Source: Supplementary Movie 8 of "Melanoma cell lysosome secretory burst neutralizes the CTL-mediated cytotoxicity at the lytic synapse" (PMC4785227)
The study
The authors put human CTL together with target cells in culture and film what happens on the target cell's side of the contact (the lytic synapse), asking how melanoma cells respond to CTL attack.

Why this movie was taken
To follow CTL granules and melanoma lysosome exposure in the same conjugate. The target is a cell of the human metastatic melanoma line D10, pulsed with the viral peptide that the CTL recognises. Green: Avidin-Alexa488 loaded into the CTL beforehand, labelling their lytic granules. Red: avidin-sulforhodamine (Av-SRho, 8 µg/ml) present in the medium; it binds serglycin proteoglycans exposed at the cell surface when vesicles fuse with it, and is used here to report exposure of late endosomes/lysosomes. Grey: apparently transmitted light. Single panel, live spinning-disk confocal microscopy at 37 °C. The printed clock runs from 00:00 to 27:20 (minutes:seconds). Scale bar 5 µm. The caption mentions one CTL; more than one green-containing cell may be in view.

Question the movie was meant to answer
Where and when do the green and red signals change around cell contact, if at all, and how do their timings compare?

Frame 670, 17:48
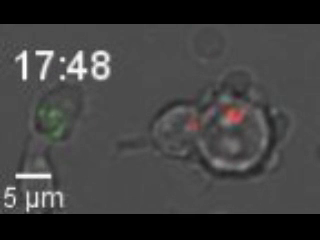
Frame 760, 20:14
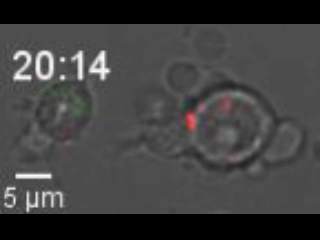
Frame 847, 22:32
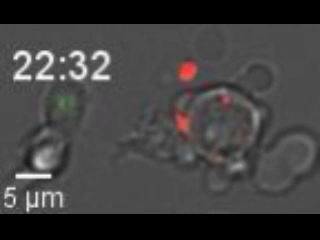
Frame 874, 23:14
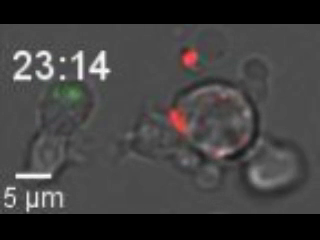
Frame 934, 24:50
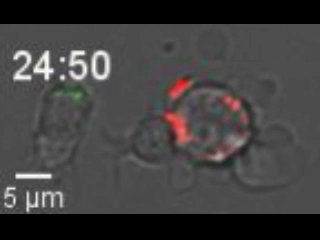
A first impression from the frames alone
Synaptic Av-SRho exposure builds in steps for almost 12 minutes instead of as one brief repair pulse. Frames: label appears faintly at about 15:34, is a dim spot at 16:24-17:48, jumps to a sharp band at 17:58, thickens by 20:14, lengthens by 24:12 and is a large compact patch at 27:02-27:20. The main D10 body stays round and the CTL stays attached throughout. Knowledge: calcium-triggered lysosome exocytosis for membrane repair is usually described as fast, starting within seconds of perforation. Inference: the target may keep discharging lysosomal contents into the cleft, either because perforation is repeated or because secretion is sustained. Dense proteoglycan or proteases there could blunt perforin and so protect the cell. Continued avidin binding to material already exposed, CTL serglycin and focus shifts are the alternatives.

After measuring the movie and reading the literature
Melanoma's lysosome label builds at T-cell contact
In this one pair of cells, a dye marking exposed lysosome contents built up for about nine minutes where a killer T cell held a melanoma cell, as the authors already plot for many pairs; separate steps could not be told from ordinary ups and downs, and the final enlargement includes a red particle that drifted in.

Build-up at the contact is real in this one conjugate and already in the paper; separate steps are not established; what drives it cannot be tested here, because the movie has no fusion, calcium, membrane-integrity or survival signal.

A killer T cell touches the melanoma cell from about 7 min. Red avidin appears at the contact around 15:40 and grows from about 6,300 units and 189 pixels at 15:48 to 59,000 units and 824 pixels at 24:12, almost unsaturated.

At the sharp '17:58' jump the peak doubles between two decoded frames, while area stays flat and the sum rises modestly. It partly recovers a fall a minute earlier. From 16 to 25 min there are three marked rises and three falls. Two rises are no larger than the biggest falls; the third, at 23:13, is about twice as large. I first blamed focus. Tested, synaptic red does not follow image sharpness (r = 0.00; changes r = 0.32, p = 0.14). So the unevenness is unexplained, and the 23:13 rise may be a genuine faster phase.

The end is contaminated. A red particle enters at about 22:10, tumbles, docks near 25:00 and merges, adding roughly 29,000-43,000 units. The clean duration is about nine minutes, not twelve.

In other movies the contact label rises in 2 of 2 pulsed, SNAP-23-competent D10 movies and in 0 of 3 comparisons (unpulsed, SNAP-23 silenced, JY). Only one of the two positives runs long enough to test persistence. The silenced movie is a weak control, since its T cell is often out of focus, and my score misses pale label in the unpulsed movie. Label also rises elsewhere on the positive cells. The pattern favours melanoma exocytosis over T-cell serglycin, though T-cell granules do bind avidin. Slow binding and recycling of pre-labelled endosomes remain possible: D10 takes up avidin constitutively, with ups and downs, without T cells.

The authors plot a near-linear 10-min rise in 14 conjugates (Fig 4d) and its loss in eight SNAP-23-silenced ones (Fig 6d), and propose perforin pores as trigger and perforin breakdown as protection. Toxin-wounded cells release cathepsins and reseal within seconds, and serial perforin damage is known in other tumour cells. The finding is therefore ordinary for this paper. At most, an uneven time course in one cell is left over.

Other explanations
1. Discrete repeated discharges after repeated perforin hits (10-15%). For: three upward shifts, the 23:13 one about twice any fall, and focus does not explain them statistically. Against: comparable falls for 2 of 3, flat area at 671-673. No calcium or PI test possible.
2. Slow avidin binding to, or spreading of, material exposed early (15% as main cause). For: cumulative probe. Against: area grows 189 to 824 px, which does not exclude spreading. Needs a second avidin colour; cannot be run.
3. CTL serglycin (10%). For: CTL granules bind avidin and overlap perforin (Supp. Fig 5); green in the attached CTL has faded before red appears. Against: no contact rise in 1 of 1 JY movie or 1 of 1 SNAP-23-silenced movie, 8 silenced conjugates flat in Fig 6d. Degranulation in those conjugates was not visible.
4. Recycling of melanoma endosomes already loaded with avidin (15% contributor). For: body red falls from about 21,500 to 5,000 while synaptic red rises at 19:30-20:15; D10 take up Av-SRho constitutively (Fig 3b). Against: frame-wise correlation only -0.15, and the synaptic gain exceeds the loss.
5. Focus or position change shaping the trace: focus not supported; position untested.
6. Imported particle: certain contributor after about 25:00, none before docking.
7. Dying-cell binding: possible late (large blebs, rim red from about 24 min); no viability dye.

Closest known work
PMC4785227 (source, opened): nearest. Same cells, dye, multi-minute synaptic build-up, SNAP-23 test and protective interpretation. It does not discuss single-cell steps. Left as new: at most an unproven uneven time course in one conjugate.
PMC8410835 (opened, passages): repeated sublethal perforin hits are integrated and repaired over minutes to hours in tumour cells, citing the source paper; no lysosome exposure imaged in the passages read.
PMC4814109 (opened, passages): after streptolysin O wounding, cathepsins B/L appear within 5 s and resealing takes under 30 s; supports 'fast repair', but for a bulk toxin.
PMC439782, PMC9288431, PMC9395514: seen only as search entries, not opened.

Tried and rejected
Focus as the cause of the steps: tested and not supported (r = 0.00, p = 1.0; changes r = 0.32, p = 0.14), so my earlier claim that steps are mostly focus is withdrawn. Frozen or duplicated frames: none among decoded frames; only every second frame was decoded. Compression refresh at 673: not among the top 40 whole-field colour changes. Saturation: negligible before 24:25, present later. Transfer from cell body as driver: r = -0.15. Whole-frame scoring of other movies was replaced by a contact band beside the green CTL. Limits of that band: it is in display units; it needs a visible green CTL (none detected for two of 12 time bins in Movie 14, and few pixels for half of Movie 12); it scores near zero for the pale label seen by eye in Movie 7, so its sensitivity there is poor. It does detect the visible rise in Movies 6 and 14.

